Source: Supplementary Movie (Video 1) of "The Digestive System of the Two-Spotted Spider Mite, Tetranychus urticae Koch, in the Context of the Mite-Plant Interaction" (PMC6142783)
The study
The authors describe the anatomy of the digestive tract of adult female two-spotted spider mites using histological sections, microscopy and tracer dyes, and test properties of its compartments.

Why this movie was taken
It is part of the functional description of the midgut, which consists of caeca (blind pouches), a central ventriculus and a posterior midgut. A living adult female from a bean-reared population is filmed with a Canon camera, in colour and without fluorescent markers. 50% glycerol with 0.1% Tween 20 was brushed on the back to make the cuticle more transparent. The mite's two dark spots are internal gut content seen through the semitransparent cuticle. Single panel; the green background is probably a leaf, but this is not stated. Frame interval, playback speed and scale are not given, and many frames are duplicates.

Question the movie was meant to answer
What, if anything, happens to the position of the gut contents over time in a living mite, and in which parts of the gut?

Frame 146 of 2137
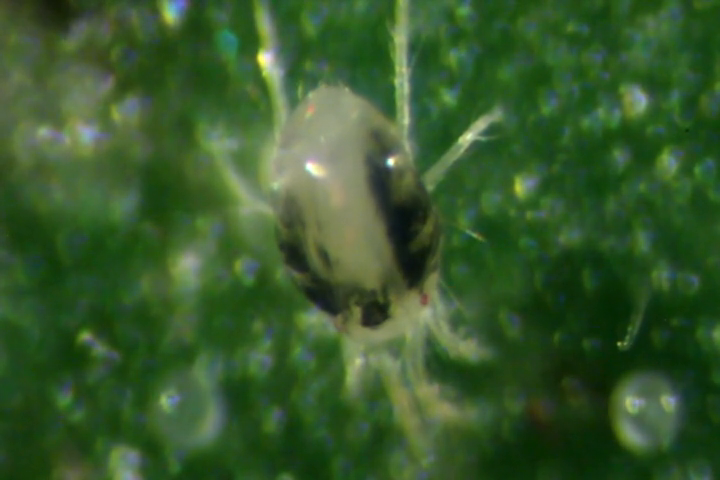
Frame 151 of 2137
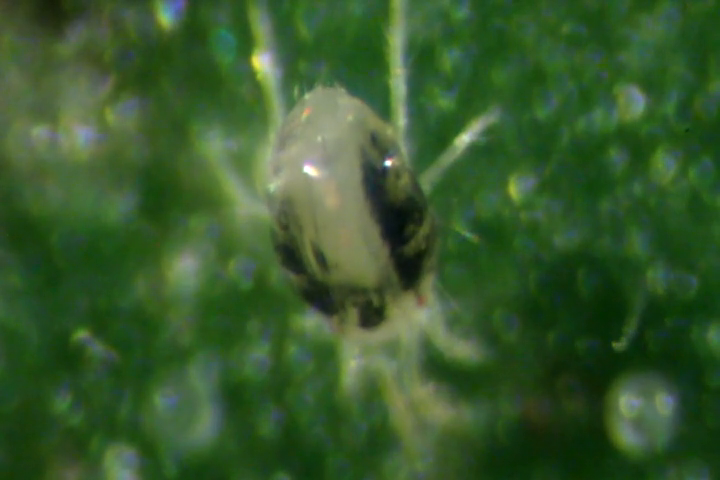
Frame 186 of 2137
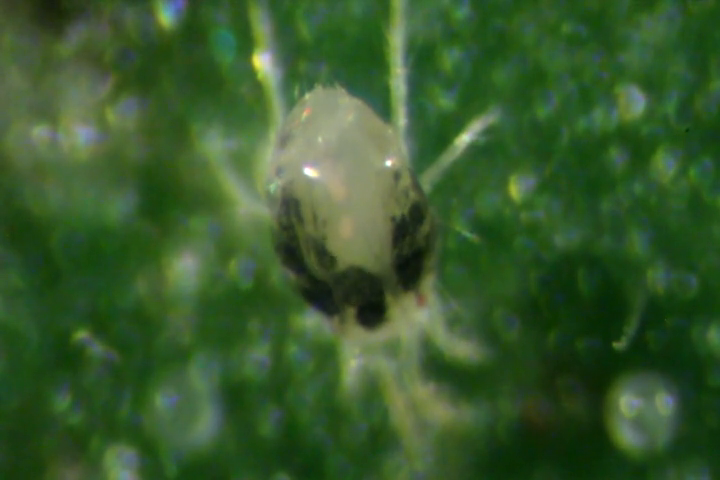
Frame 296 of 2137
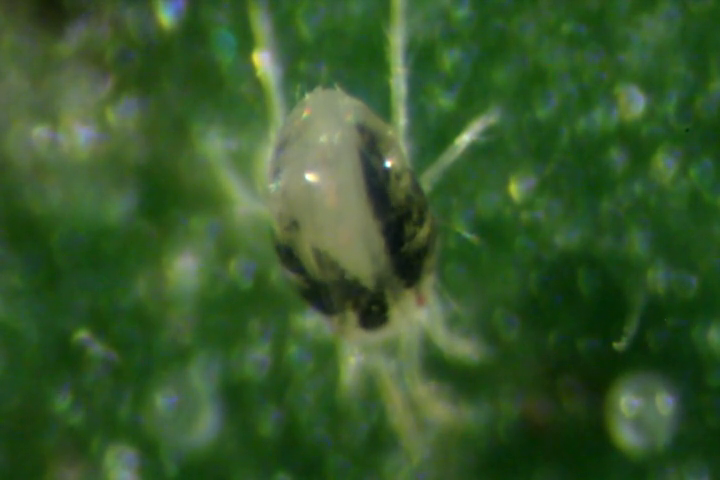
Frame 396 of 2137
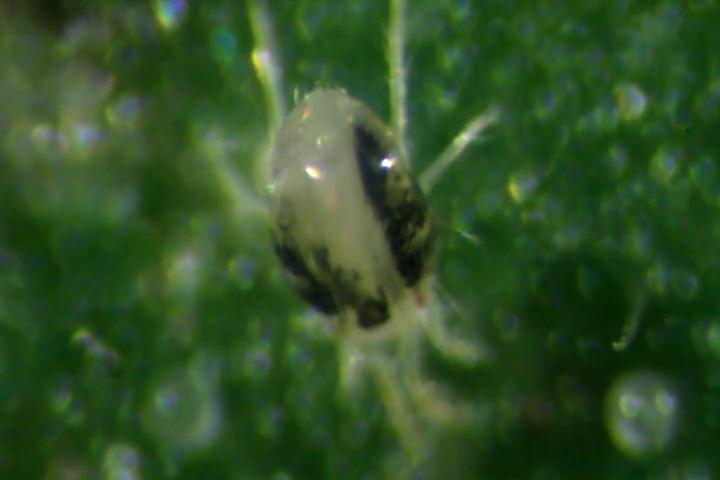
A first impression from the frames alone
Recurring large emptying waves that start at the blind tip and run headward at fairly regular intervals. Seen: the dark column clears first at its rear tip, bunches at mid-body, and then joins or loads the ventricular front. My notes place eight such events near frames 160, 480, 690, 965, 1225, 1475, 1780 and 2060, so gaps are about 210-320 frames. Contact-sheet pairs such as 151/184, 446/489 and 1770/1796 show the same order. Legs stay planted during most of them. Inference: a wall contraction that repeatedly begins at or near the tip, perhaps paced or stretch-triggered. The background says only that contents may move; it gives no rhythm or direction. The interval is in file frames, many of them duplicates, so real timing is unknown.

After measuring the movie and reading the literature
Mite gut pouch empties in tip-first waves
In one living spider mite, one of the two rear gut pouches emptied eight times in one film, each time clearing from its blind rear tip toward the head, while the opposite pouch on average filled and then partly drained.

What could not be tested comes first: this is one glycerol-treated mite, with no second movie, no time scale and no view of muscle. Cause, pacing and generality are therefore inferences.

The spider mite's dark spots are digestive cells packed in two long blind pouches, the caudal caeca, joined at the head end by the ventricle. The claim was that the eye-side pouch empties repeatedly from its blind rear tip toward the head, at fairly regular spacing.

The emptying order holds in 8 of 8 events. A kymograph along the inner column, scanned for moving edges without the reader's list, gave eight strong headward clearing fronts at the listed times. I reran it at four strip positions, raw and registered: all eight appear, always headward, in 7 of 8 runs; one strip loses one event. The only extra signals have no travel and coincide with body shifts. No strong front cleared toward the tip. The sheets agree. Weaknesses: two fronts are too fast to resolve, contents clearly bunch ahead of the front in only five events, and four events overlap body or camera motion. The other four occur with the body almost still.

The contents cross over. On average, as the eye-side pouch pales, the opposite pouch and the ventricular region darken within about 40 frames, then the change relaxes; the sides are anticorrelated (-0.54). The opposite pouch shows four headward clearings in every strip tried, three of them about 50-100 frames after an eye-side emptying and one just before, but also some tipward ones in its outer strips. Tip-first emptying is thus established for one pouch only.

Regularity is weaker than it sounds. Seven gaps average 275 file frames with a CV of 0.13, yet a process with a 200-frame recovery time is this even 11% of the time, and autocorrelation near one period is weak. Neither a pacemaker nor a stretch trigger is shown; the tip was much paler before the first event than before the rest. A refill-limited cycle is the modest reading.

The source paper already reports the core fact with this movie: dorsal longitudinal muscles move contents from one caudal caecum to the other. Its figures on these muscles (3B, 4K, Image_5) are static, and no passage or figure I opened gives the tip origin or interval. 'Wall contraction' is better phrased as a squeeze probably made by body muscles. Waves along tick caeca and reversing waves in flatworm blind guts make this a new instance of known behaviour. Several untreated mites, filmed squarely from above at a known rate, would test both pouches and the timing.

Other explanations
1. Paced rhythm. For: CV 0.13 over 7 gaps. Against: weak autocorrelation at one period; a 200-frame dead time gives CV this low 11% of the time. Perhaps 30%.
2. Stretch- or fill-triggered. Against: minimum tip brightness before 161 was 84, 36-65 before the other seven, so no fixed fill level. Brightness may not measure stretch. Perhaps 25%.
3. Refill-limited cycle without a clock. Fits the intervals; not directly tested. Perhaps 45%.
4. Body roll or camera motion. Against: eye and rear tip nearly still at 4 of 8 events; body shifts (1077, 1365) give zero-travel signals, unlike the eight. Under 3%.
5. Whole-body pressure or push from the opposite caecum. Would fill, not clear, the eye-side tip; plausible for refill. However, the opposite caecum clears just before event 2073, so order between sides is not fixed. About 10%.
6. Glycerol/Tween or handling effect on motility: not excluded; no untreated mite.

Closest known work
Nearest: PMC6142783 (opened), same mite and movie; reports side-to-side movement and the muscle. Left as new: tip-first order in 8 of 8 events of one caecum, their intervals, and the opposite side's timing.
PMC11091117 (opened): isolated tick midgut under a labelled kinin shows 'clear peristaltic waves moving along the caeca' and rhythmic pulses, with caecal muscle. Same: acarine caecal peristalsis. Differs: peptide-induced, ex vivo; no tip origin in the passages read.
PMC11658467 (opened): polyclad flatworm gut, rhythmic reversing peristalsis including from outermost blind branches to the pharynx. Differs: phylum, during ingestion.
PMC11903454 (opened): chicken embryo caecum, wave origins at its endpoints. Differs: vertebrate smooth muscle.
PMC5602048 (opened): predatory mite gut histology; cites tick midgut peristalsis in defecation, no live waves.
All 10 searches used (29-31 and the source-term search 29); none returned live caecal waves in a mite. Older closed Tetranychus literature was unreachable, so absence in print is not established.

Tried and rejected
- Fixed fill-level trigger: tip darkness before events is not constant.
- Clock by autocorrelation: weak at a single period.
- Frames 1077 and 1365 as extra events: zero travel, body movement.
- Tip-first as a rule for both caeca: the first strip gave five headward and five tipward fronts; the rerun gives four headward in all three strips, with tipward ones only in the outer strips, at a lower threshold of 2.8. Undecided.
- Strip placement as the cause of the result: ruled out for the eye side in 7 of 8 runs; one raw strip lost event 1225.
- Universal bunching: darkest-time order rho ranges from -0.32 to 0.99.
- Rear tip by component labelling failed; replaced by an edge profile.

